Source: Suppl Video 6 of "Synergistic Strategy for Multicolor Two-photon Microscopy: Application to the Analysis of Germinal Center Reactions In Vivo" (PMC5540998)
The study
The authors build a two-photon microscope that uses two synchronized femtosecond lasers (Ti:Sa and OPO) and a spectral unmixing method to film many cell types at once in lymph nodes of living, anaesthetised mice.

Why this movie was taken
It is the conventional one-laser recording (Ti:Sa only, 930 nm), made for comparison with the two-laser recordings. It shows the exposed popliteal lymph node of a mouse immunized with NP-CGG, day 7 after immunization. Blue: naive B cells (Hoechst). Green: B1-8 germinal center B cells (GFP). Red: blood vessels (rhodamine-dextran). Two panels show the same field: left, with coloured lines marking the tracks of naive B cells; right, without tracks. Time-lapse 3D view, 500 x 500 µm; depth is given as 40 µm in the supplement and 30 µm in the figure legend. Stacks every 20 s according to the supplement (the main text also says 15 s). No clock is visible in the frames checked.

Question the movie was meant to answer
How do naive B cells move in the lymph node under single-laser excitation, as a reference for judging the tissue burden of two-laser excitation?

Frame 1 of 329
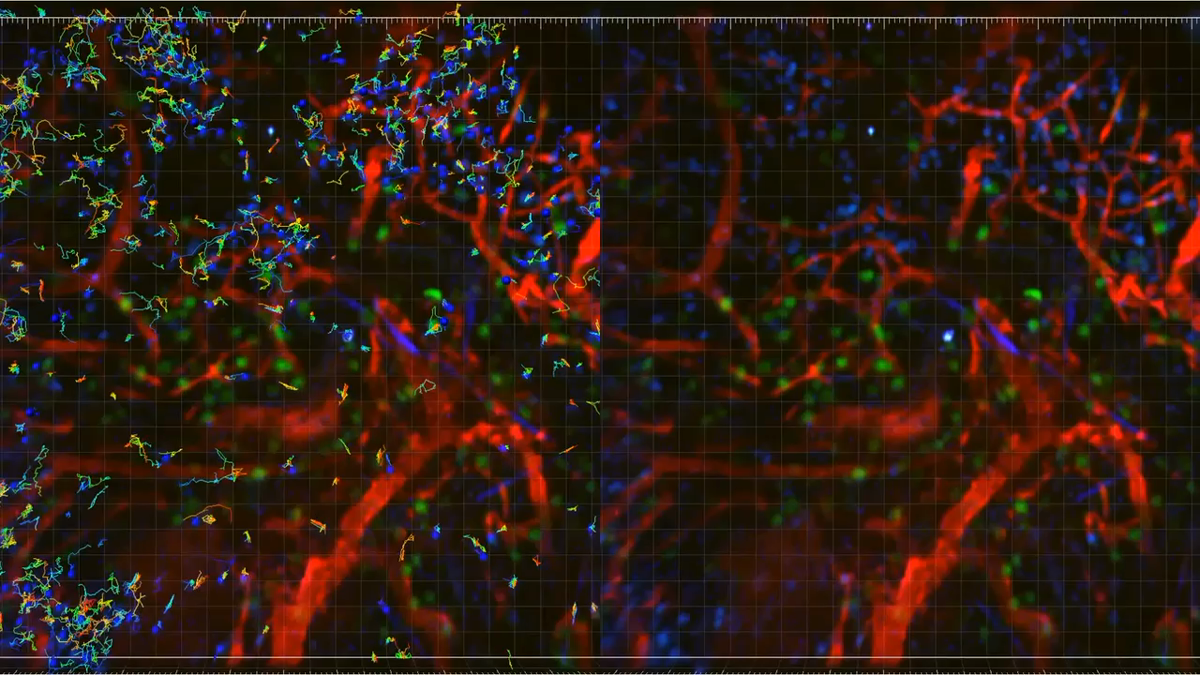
Naive B cells spend hours patrolling the follicles of a lymph node, crawling over stromal and follicular dendritic cell networks that, from other work, hold them there through CXCL13 and its receptor CXCR5. They enter from blood through high endothelial venules and move at several micrometres per minute, largely as a random walk, which lets each cell sample antigen. Seven days after NP-CGG, B1-8 cells, whose receptors can bind NP, should be dividing and undergoing selection in germinal centers. The recording asks how naive cells move under one laser, since damaged or poorly perfused tissue would slow them.

At the start, Hoechst-labelled naive cells are concentrated in several patches, the densest interlaced with fine branching capillaries, so these are probably follicles or their edges. GFP-positive B1-8 cells lie mostly between those patches, scattered among vessels rather than in one compact germinal center; some could be activated cells or plasmablasts outside it. Dextran fills capillaries and wide trunks with mostly defined walls, so plasma is largely retained, though a still frame cannot prove flow. The straight fibres sharing the Hoechst channel are probably collagen second-harmonic signal. The tracks, apparently drawn in full already, are mostly short and winding, previewing confined wandering rather than directed migration.

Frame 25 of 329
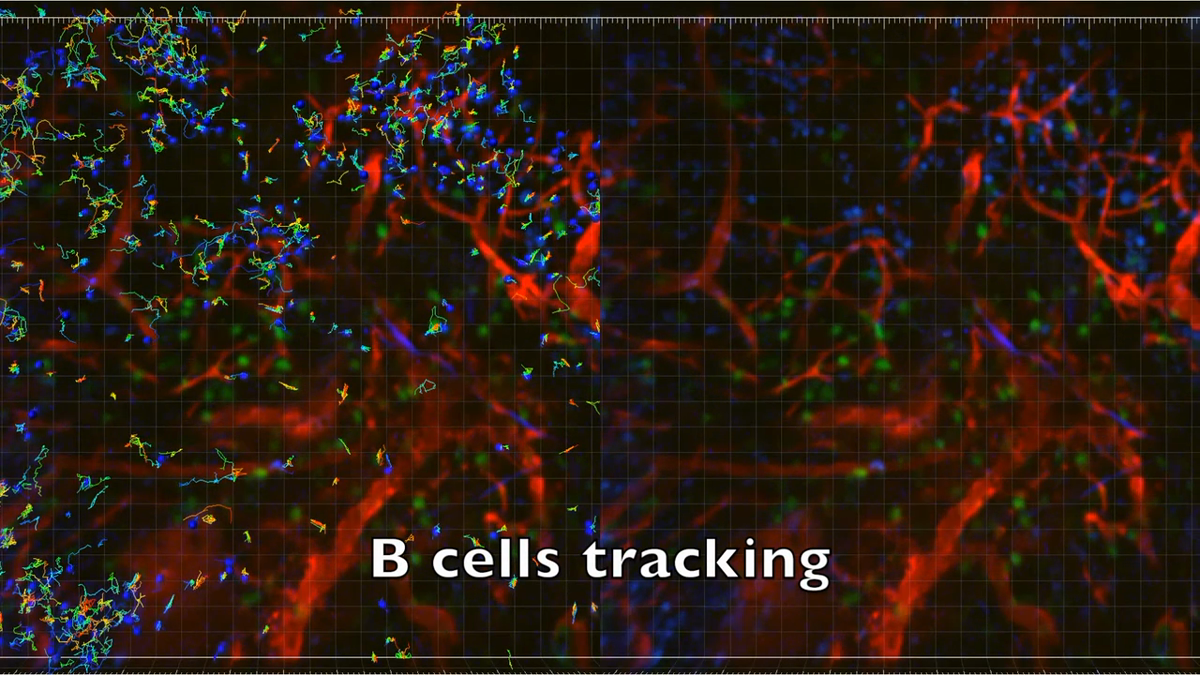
Naive B cells keep patrolling within their own territories. In the densest patches individual Hoechst-labelled cells have changed places relative to the nearby capillaries, yet the patches keep roughly the same positions and no stream of cells leaves them. That is what locally random crawling would produce if follicular cues, probably CXCL13, held the cells in place. The track lines have not grown, which confirms that they show whole paths; motility has to be judged from the cells themselves.

B1-8 cells also remain scattered in the zone between patches. One GFP-positive cell against a vessel, just below its fork, fades without moving sideways, so it probably slipped out of the imaged depth, or the tissue drifted slightly.

A slight focal shift would also explain why the vessel network looks altered and the dextran around the large trunk's junction looks dimmer and more diffuse. Local leakage is possible, but most vessels keep distinct outlines, and I see no sign of general barrier failure.

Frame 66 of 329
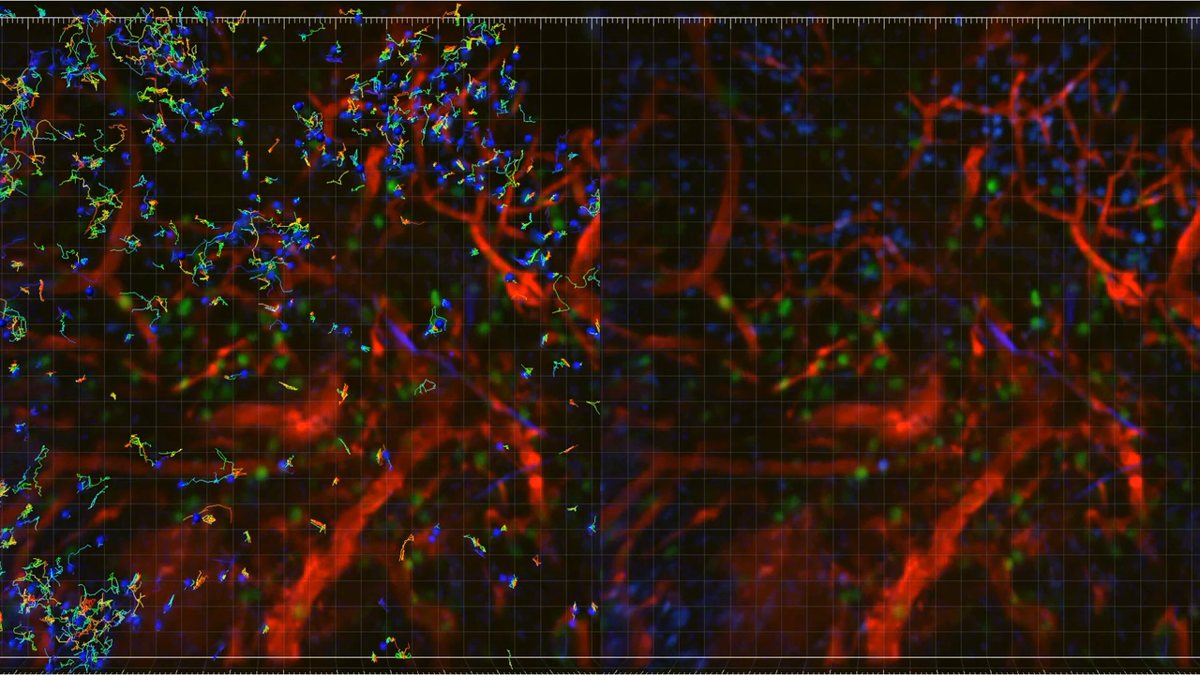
Naive B cells continue to crawl within their territories. Individual Hoechst-labelled cells in the capillary-rich patch shift among the vessel branches, but the patch neither spreads nor empties, which again fits locally random search under retention cues. One naive cell beside a B1-8 cell along a long vessel in the deeper-lying zone has barely moved, so motility differs between cells; whether the two touch cannot be told.

The B1-8 cell that had faded just below the vessel fork is visible again at the same place, and another GFP-positive cell near the collagen fibre becomes brighter and elongated. Nearby vessel segments sharpen at the same time, while a small vessel loop elsewhere dims. Slow tissue drift in depth therefore explains the earlier fading better than departure of the cell, and some apparent cell changes are probably drift too.

Dextran behaves less simply. The vessel junction is better defined and has no spreading halo, but the wide central dextran-positive region brightens and its bright area doubles, from about 590 to 1,170 µm². Drift could bring more of a vessel or sinus into the imaged depth; local pooling or leakage of plasma is also possible and now needs watching.

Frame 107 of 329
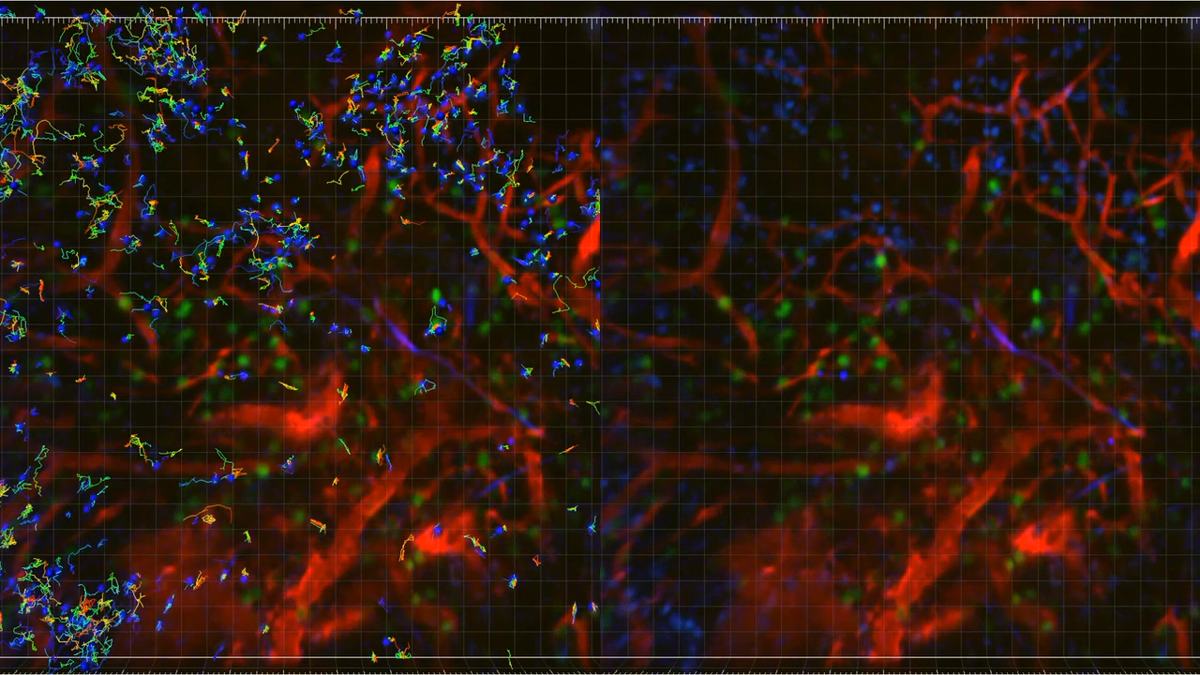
Naive B cells continue local search: Hoechst-labelled cells rearrange within the capillary-rich patches, which keep their territories. The slow naive cell beside a B1-8 cell on the long vessel stayed close for much of this interval, then faded in place while the B1-8 cell remained. It probably moved out of the imaged depth, though drift could hide it if the two lie at different depths. Another B1-8 cell brightens at the vessel loop near naive cells, so the two populations are not strictly separated.

The clearest change is vascular. Beside the large trunk, dextran signal starts as a faint smear, condenses into a bright core and then widens in steps, from about 125 to 1,370 µm² of bright area, or roughly tenfold. Dark rounded gaps inside it look like unlabelled cells surrounded by dextran. A second, smaller patch lights up near the trunk's base during the same minutes. The GFP-positive cells beside the first patch and the trunk itself stay in view, so a structure simply drifting into focus is not enough to explain both patches. Local escape of plasma into tissue, or filling of a sinus, is more likely; uptake by phagocytes could add to it. Drift still acts elsewhere, since a nearby curved vessel fades and the distant junction dims.

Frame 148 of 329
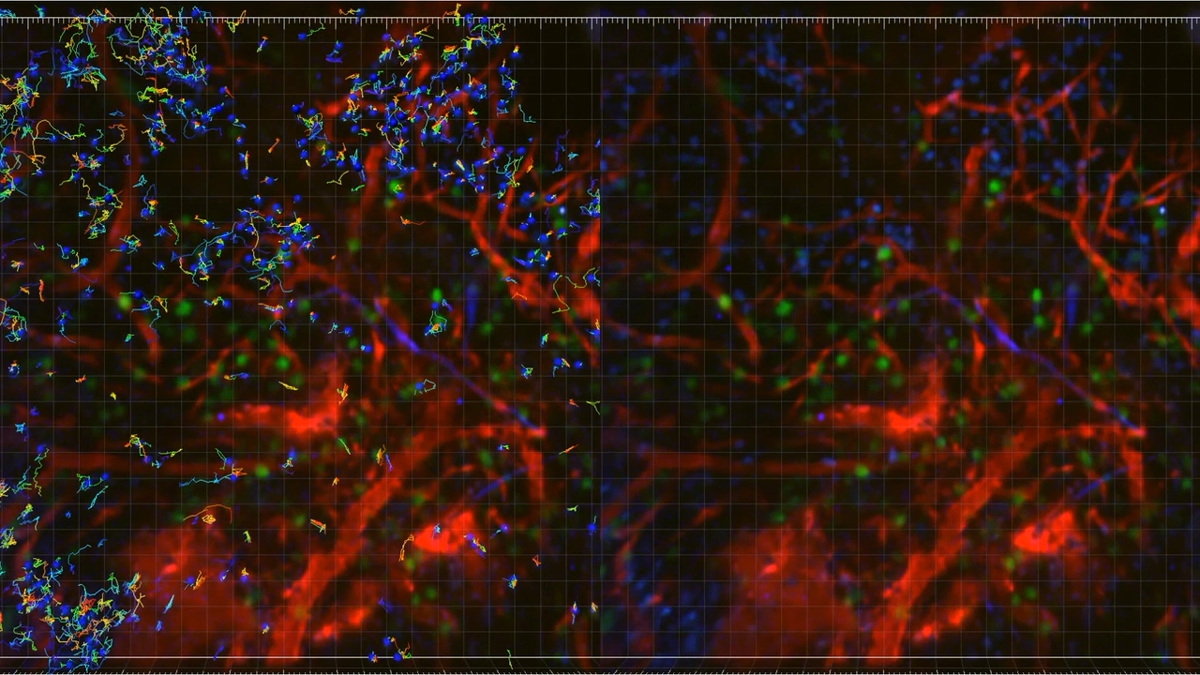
Naive B cells and B1-8 cells now differ clearly in behaviour. Hoechst-labelled cells keep rearranging among the capillaries inside unchanged territories, whereas most GFP-positive cells hold nearly the same positions, including the bright pair near the collagen fibre, the one at the vessel loop and one on the long vessel. Germinal center B cells elsewhere are highly motile (PMC6414452), so these static cells fit better with plasmablasts settled beside vessels, or with autofluorescent macrophages; shape alone cannot decide. The slow naive cell on the long vessel is visible again beside its B1-8 neighbour, so drift had probably hidden it.

Beside the fibre, a compact dextran-positive body becomes distinct early in the interval and then holds its place. It could be a phagocyte that has taken up dextran or a short vessel segment entering focus. Drift still contributes, since the vessel beside a B1-8 cell brightens only briefly and the wide vessel at the margin of the field fades, then partly returns.

The dextran patch beside the trunk keeps growing, more slowly, from about 1,370 to 1,650 µm², and the smaller patch near the trunk's base also enlarges. Slow enlargement at two sites fits continuing local accumulation, by leakage or sinus filling.

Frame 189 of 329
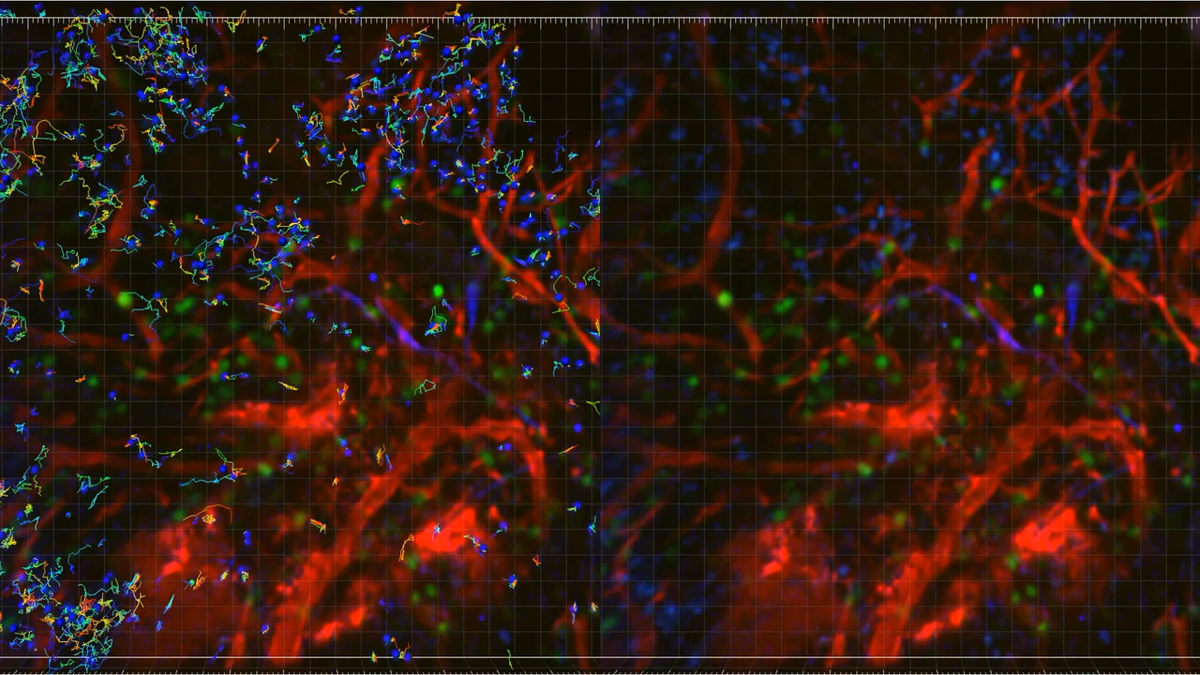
Naive B cells keep searching locally: Hoechst-labelled cells rearrange among the capillaries, while their patches neither spread nor merge. Sustained confinement of this kind still fits follicular retention.

The B1-8 cells remain scattered between the patches. The brightest one near the collagen fibre holds its place throughout, whereas its neighbour and the cell at the vessel loop dim without a clear sideways move. Drift in depth probably accounts for that, because by the end the far part of the fibre fades, the wide marginal vessel gives way to a thin, sharp capillary, and the arch joining the large trunk becomes more continuous.

The dextran-positive body beside the fibre brightens briefly, fades, reappears weakly and is nearly lost by the end, always at one place. Drift could carry either a vessel segment or a stationary phagocyte in and out of the imaged depth, so its identity stays open. The patch beside the trunk grows by about a third, to roughly 2,200 µm², and its dense core grows by about half. It does not flicker like the body or the capillaries. Steady one-way growth beside stationary cells points to dextran accumulating there, probably outside the vessels.

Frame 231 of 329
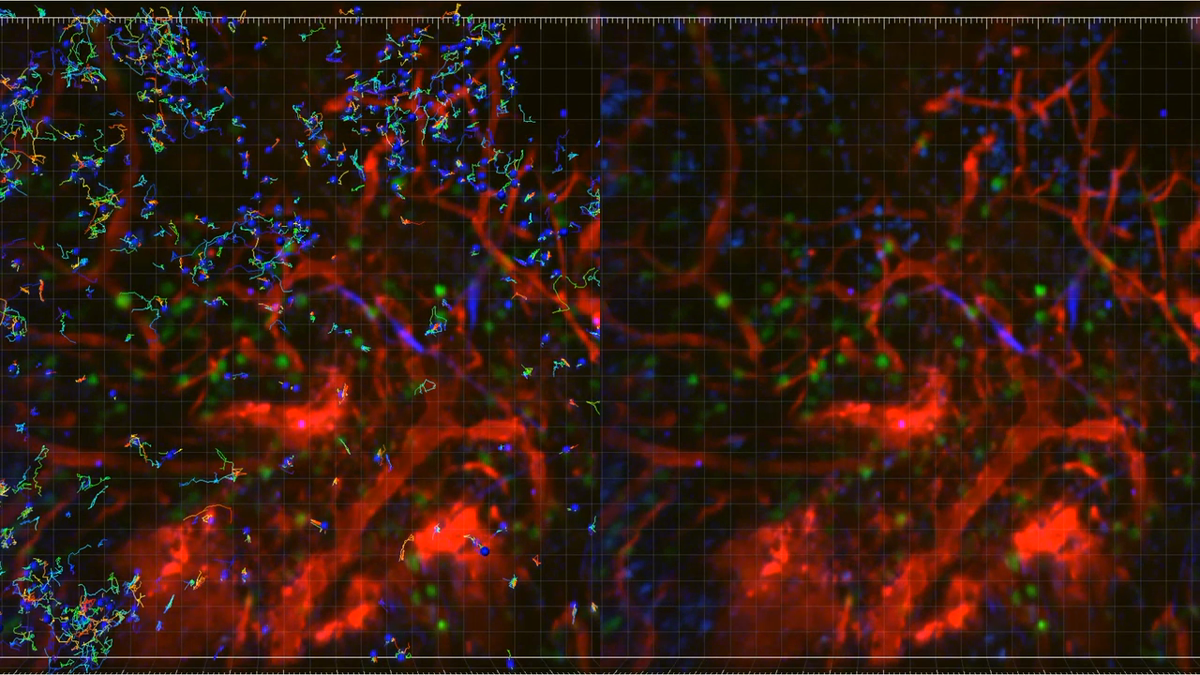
Naive B cells are still searching locally. Hoechst-labelled cells rearrange beside the capillaries and around the small vessel loop, while their patches keep their territories, so there is no sign that motility or retention has collapsed under continued imaging.

A few isolated, bright Hoechst-channel spots appear in the vascular zone, at different places from one moment to the next; by the end one overlies the large dextran-positive region and another lies along a long vessel. Most such spots last a single stack and lie on dextran-bright tissue no more often than chance would give, so they are not specifically a sign of cells carried in blood. Cells crossing the imaged depth, debris or detection artefacts remain possible. The brightest B1-8 cell near the collagen fibre stays put, consistent with a settled cell.

Some vessels change by drift in depth: a curved branch beneath the arch emerges early and then persists, while the capillary fork near the margin dims. The dextran patch beside the trunk, however, widens again by about a fifth, to roughly 2,700 µm². The broad dextran-positive area near the naive cell territory at the trunk's base side strengthens too, so dextran is now gathering at several sites.

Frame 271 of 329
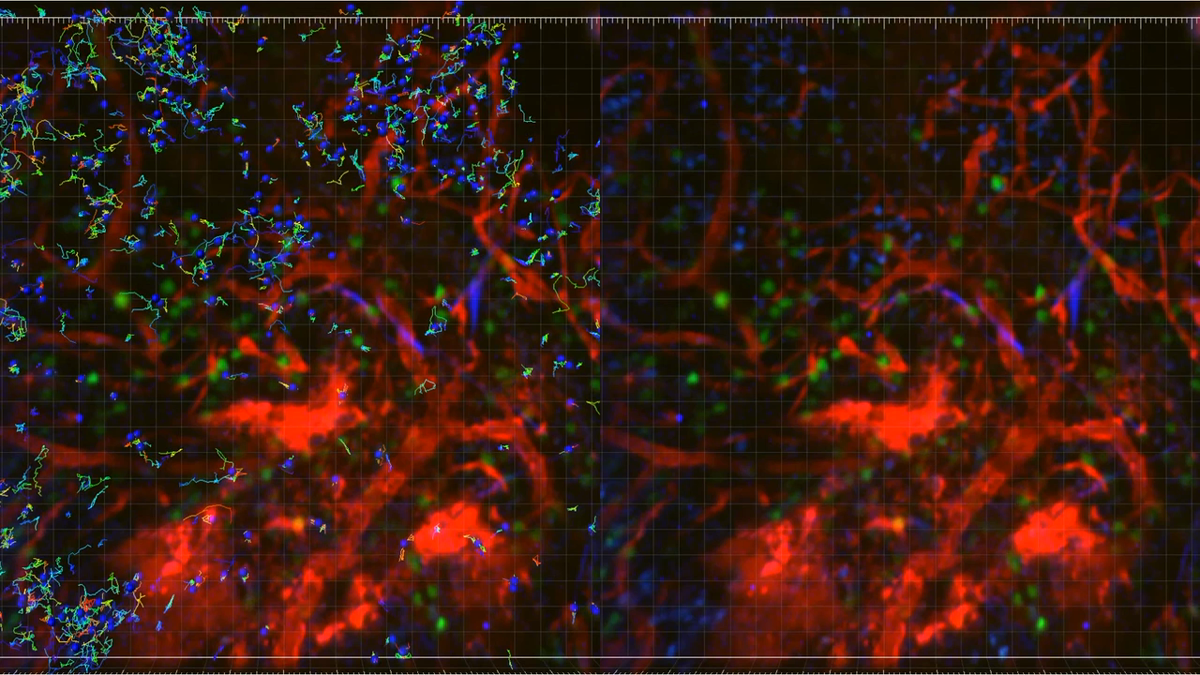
Naive B cells still search locally: Hoechst-labelled cells rearrange within the same territories, with no sign of collective arrest or exit. The isolated Hoechst-channel spot over the large dextran-positive region shifts slightly, then disappears before mid-interval, so it was probably passing through the imaged depth. Several B1-8 cells, including the bright one near the collagen fibre, remain in place.

The main event is vascular. The large central dextran-positive region thickens along one side and its dense part nearly doubles, from about 850 to 1,600 µm². The patch beside the trunk reaches about 3,100 µm² and then recedes slightly, and the tissue between them fills with small dextran-positive dots and dark rounded gaps. These gaps probably mark unlabelled cells bathed in dextran, and the dots may be phagocytes taking it up. Drift continues, since a branch of the arch fades, but it cannot easily produce the same rise at several sites while B1-8 cells stay in view. Dextran is probably accumulating outside the vessels here, through leakage, sinus drainage or both. The trunk also becomes mottled, partly perhaps because signal now surrounds it.

Beside the bright B1-8 cell a dextran-positive body at the second fibre becomes brighter and persists; the earlier body at the first fibre stays faint. Near the trunk, another compact dextran-positive body appears next to a GFP-positive cell that was already there and later overlaps it.

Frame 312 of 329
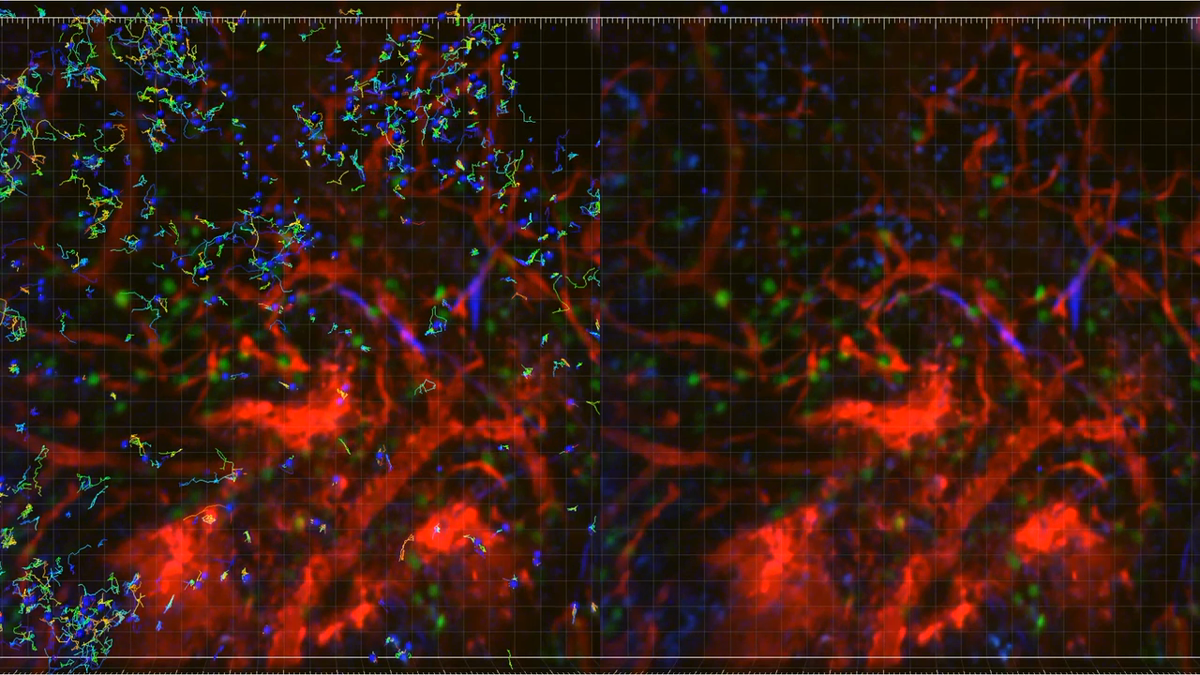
Naive B cells are still searching locally: Hoechst-labelled cells rearrange among the capillaries while their territories hold, so neither motility nor retention has visibly failed late in the recording. The track lines are the same ones drawn from the start, so they add no new information about late motion.

Isolated bright Hoechst-channel spots appear one after another beside or over the trunk and its arch, none at a place held before. Their identity cannot be followed between sightings, and overlap with dextran does not prove they are inside a vessel; cells crossing the imaged depth or debris would look the same.

The brightest B1-8 cell near the collagen fibre and the dextran-positive body beside it both persist. The body near the trunk soon loses most of its dextran signal, leaving a weak GFP-channel spot. Meanwhile a thin winding vessel emerges and stays, and the trunk regains a continuous outline, so drift probably contributed to its mottling. Dextran accumulation has nearly levelled off: the central region and the patch beside the trunk shrink by about a tenth, while the broad area at the trunk's base side still widens by about a tenth. The signal does not clear, as it would if a brief shift in depth had brought it into view.

